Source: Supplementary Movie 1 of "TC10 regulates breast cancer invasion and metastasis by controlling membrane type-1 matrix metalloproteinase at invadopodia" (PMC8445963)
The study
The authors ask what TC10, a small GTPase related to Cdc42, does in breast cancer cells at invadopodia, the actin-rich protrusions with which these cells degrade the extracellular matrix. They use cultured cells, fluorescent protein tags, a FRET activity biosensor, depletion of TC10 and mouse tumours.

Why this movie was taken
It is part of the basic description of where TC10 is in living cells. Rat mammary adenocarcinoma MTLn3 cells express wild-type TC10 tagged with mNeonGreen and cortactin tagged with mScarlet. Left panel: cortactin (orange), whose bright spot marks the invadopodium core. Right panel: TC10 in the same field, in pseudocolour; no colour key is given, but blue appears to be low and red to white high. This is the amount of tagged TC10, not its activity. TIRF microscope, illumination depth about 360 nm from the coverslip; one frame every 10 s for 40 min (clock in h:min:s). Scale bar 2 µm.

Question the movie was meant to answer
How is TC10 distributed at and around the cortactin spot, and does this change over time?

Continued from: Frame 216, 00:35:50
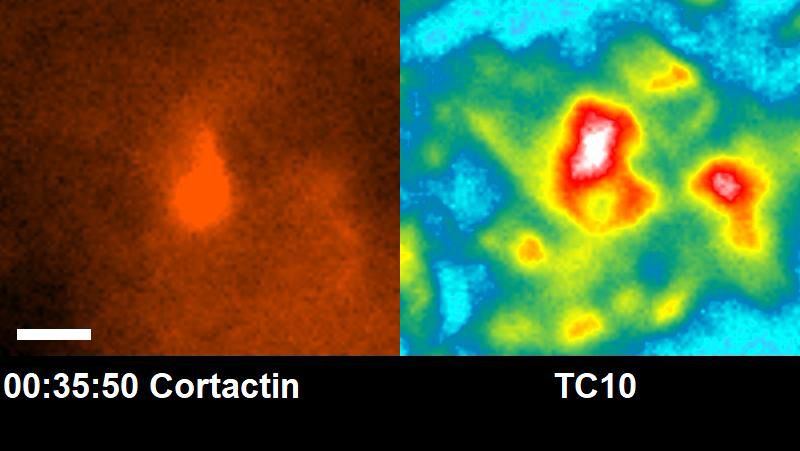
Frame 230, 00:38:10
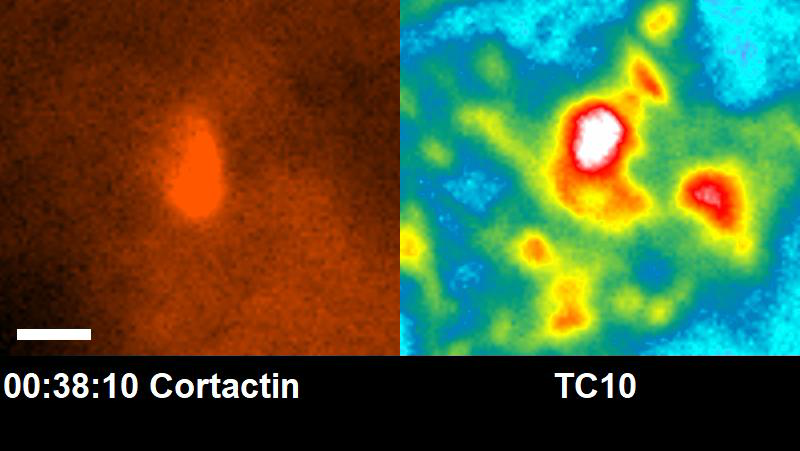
The core enlarges and rounds up the TC10 focus at its narrower lobe, this time with a change in its actin outline. The hotspot broadens until 00:37:00 and by 00:38:10 is a strong oval about 1.8 by 1.3 µm, the largest area of strongest signal so far, while the ring around the broader lobe dims. From about 00:37:20 cortactin fills out the narrower lobe modestly and the teardrop becomes a tapered oval. TC10 and actin may be gathering there together, although tilting of the core toward the coverslip could brighten both.

Beyond the narrower lobe, a TC10 compartment splits into two foci, becomes compact and sheds or is joined by an outer punctum at 00:37:00. Its inner body then shifts toward the core and meets the narrower lobe by 00:37:50 through a weaker bridge. The hotspot was already strong, so the contact cannot explain its earlier rise. It does grow slightly over the next 20 s, so a small contribution is possible, but fusion is not resolved.

The distant compartment's tail shortens as its cortactin streak fades, supporting actin shaping of that tail. It drifts with the core and still makes no contact.

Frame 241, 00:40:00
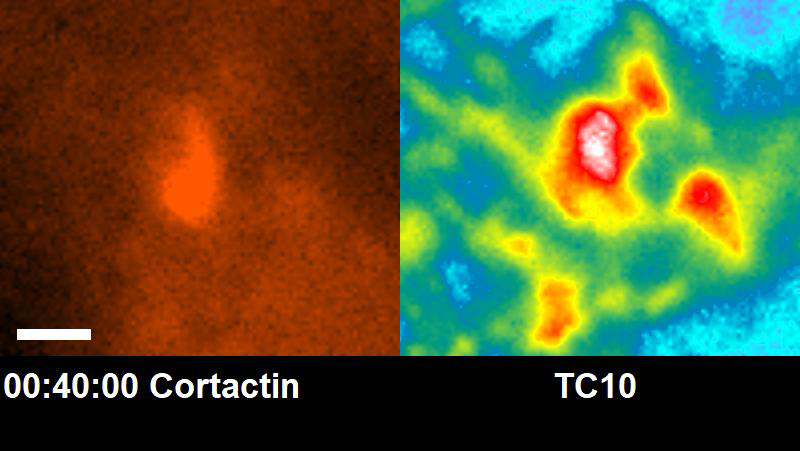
The core sheds some TC10 as its actin slims again. The hotspot at the narrower lobe eases just after 00:38:10, rebounds briefly near 00:39:20, then dims and elongates, keeping only a small patch of its strongest signal, while the ring is no longer clear around the broader lobe. Cortactin returns to a teardrop, so the filling-out I noted at 00:38:10 was temporary. TC10 and membrane may disperse as actin remodels, or the core may lift slightly from the coverslip.

The compartment beyond the narrower lobe strengthens its bridge to it, most clearly by 00:40:00. It first brightens, stretches by 00:39:40 toward a small punctum seen beside it 20 s earlier, then shortens. This fits a dynamic endosomal tubule, but the hotspot is losing TC10 meanwhile, so delivery is unsupported. The distant compartment rounds up and redraws its tail, still without contact.

Over the whole movie, TC10 remains enriched in and around a persistent cortactin core, while its peaks and neighbouring membranes rearrange within tens of seconds to minutes.

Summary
An invadopodium uses branched actin, organised by proteins such as cortactin, to push into matrix while membrane traffic brings proteases. TC10, known elsewhere to promote exocytosis [PMC3817099], could link the two. In this MTLn3 cell one cortactin core persists for 40 min, changing from two-lobed to teardrop-shaped. TC10 stays enriched over it, usually peaking at the narrower lobe. That hotspot fades and recovers within a minute or so (00:05:00–00:06:00, 00:07:00–00:08:30), then grows from roughly 0.3 to 1.3 µm² by 00:22:00, contracts and reloads (00:27:30, 00:31:20), is largest near 00:38:10 (about 1.8 µm²), and eases by 00:40:00. From about 00:14:00 TC10 often forms a ring around a poorer centre in the broader lobe; its rim dims near 00:34:00, sharpens again, and is no longer clear at the end. Flanking compartments, probably endosomes, tubules or folds, join, split and disappear. One joins the core visibly by 00:25:00; another bridges to it late (00:37:50–00:40:00). Fusion is never resolved. Most TC10 changes occur without a matching change in cortactin's outline; cortactin amount within the core cannot be compared because its display is saturated.

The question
For this one core the movie answers clearly: TC10 is concentrated at and around the cortactin spot throughout, unevenly, and its distribution changes within tens of seconds to minutes. It overlaps the core with a focus at the narrower lobe (00:00:00, 00:06:10), partly encircles the broader lobe (00:19:29, 00:31:20), and ends as a broad hotspot with weaker TC10 over the broader lobe (00:40:00). Separate TC10 patches lie within a few micrometres in all these frames. In general the answer is partial: there is one core, no membrane marker to exclude height or folding effects, and no readout of TC10 activity, cargo delivery or matrix degradation. The core in the paper's Supplementary Movie 3 also usually carries more TC10 than its surroundings, but more weakly, so enrichment may be common while this bright hotspot may not be.

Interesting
First, the TC10 hotspot lies about 0.7–1.4 µm from the centre of the broader cortactin lobe in sampled frames from start to end (about 1.1 µm at 00:00:00, 1.4 µm at 00:31:20, 1.3 µm at 00:40:00). This could mark a preferred delivery or retention site. The offset is fairly certain, though cortactin is saturated on display; its meaning is not. Imaging TC10 with Exo70 and pH-sensitive MT1-MMP, plus FRAP, would separate exocytosis from trapping.

Second, the ring (00:19:29, 00:31:20) suggests that TC10 membrane wraps the actin core, or that TC10 is removed from its centre. Its poor centre stays over the broader cortactin lobe as both drift. I am moderately sure of the pattern and unsure of the cause. A membrane marker with super-resolution imaging, and the activity biosensor in the same place, would test this.

Third, compartments contact the core without a lasting hotspot gain (25:00 and 37:50–40:00 on the clock), which could mean tethering, recycling or simple proximity. Confidence is low. In Supplementary Movie 2, local TC10 and MT1-MMP signals tend to coincide, so these compartments might carry protease, though no MT1-MMP is imaged here. Endosomal markers, photoactivating TC10 in one compartment, and correlative electron microscopy could show whether membrane or protein passes across.

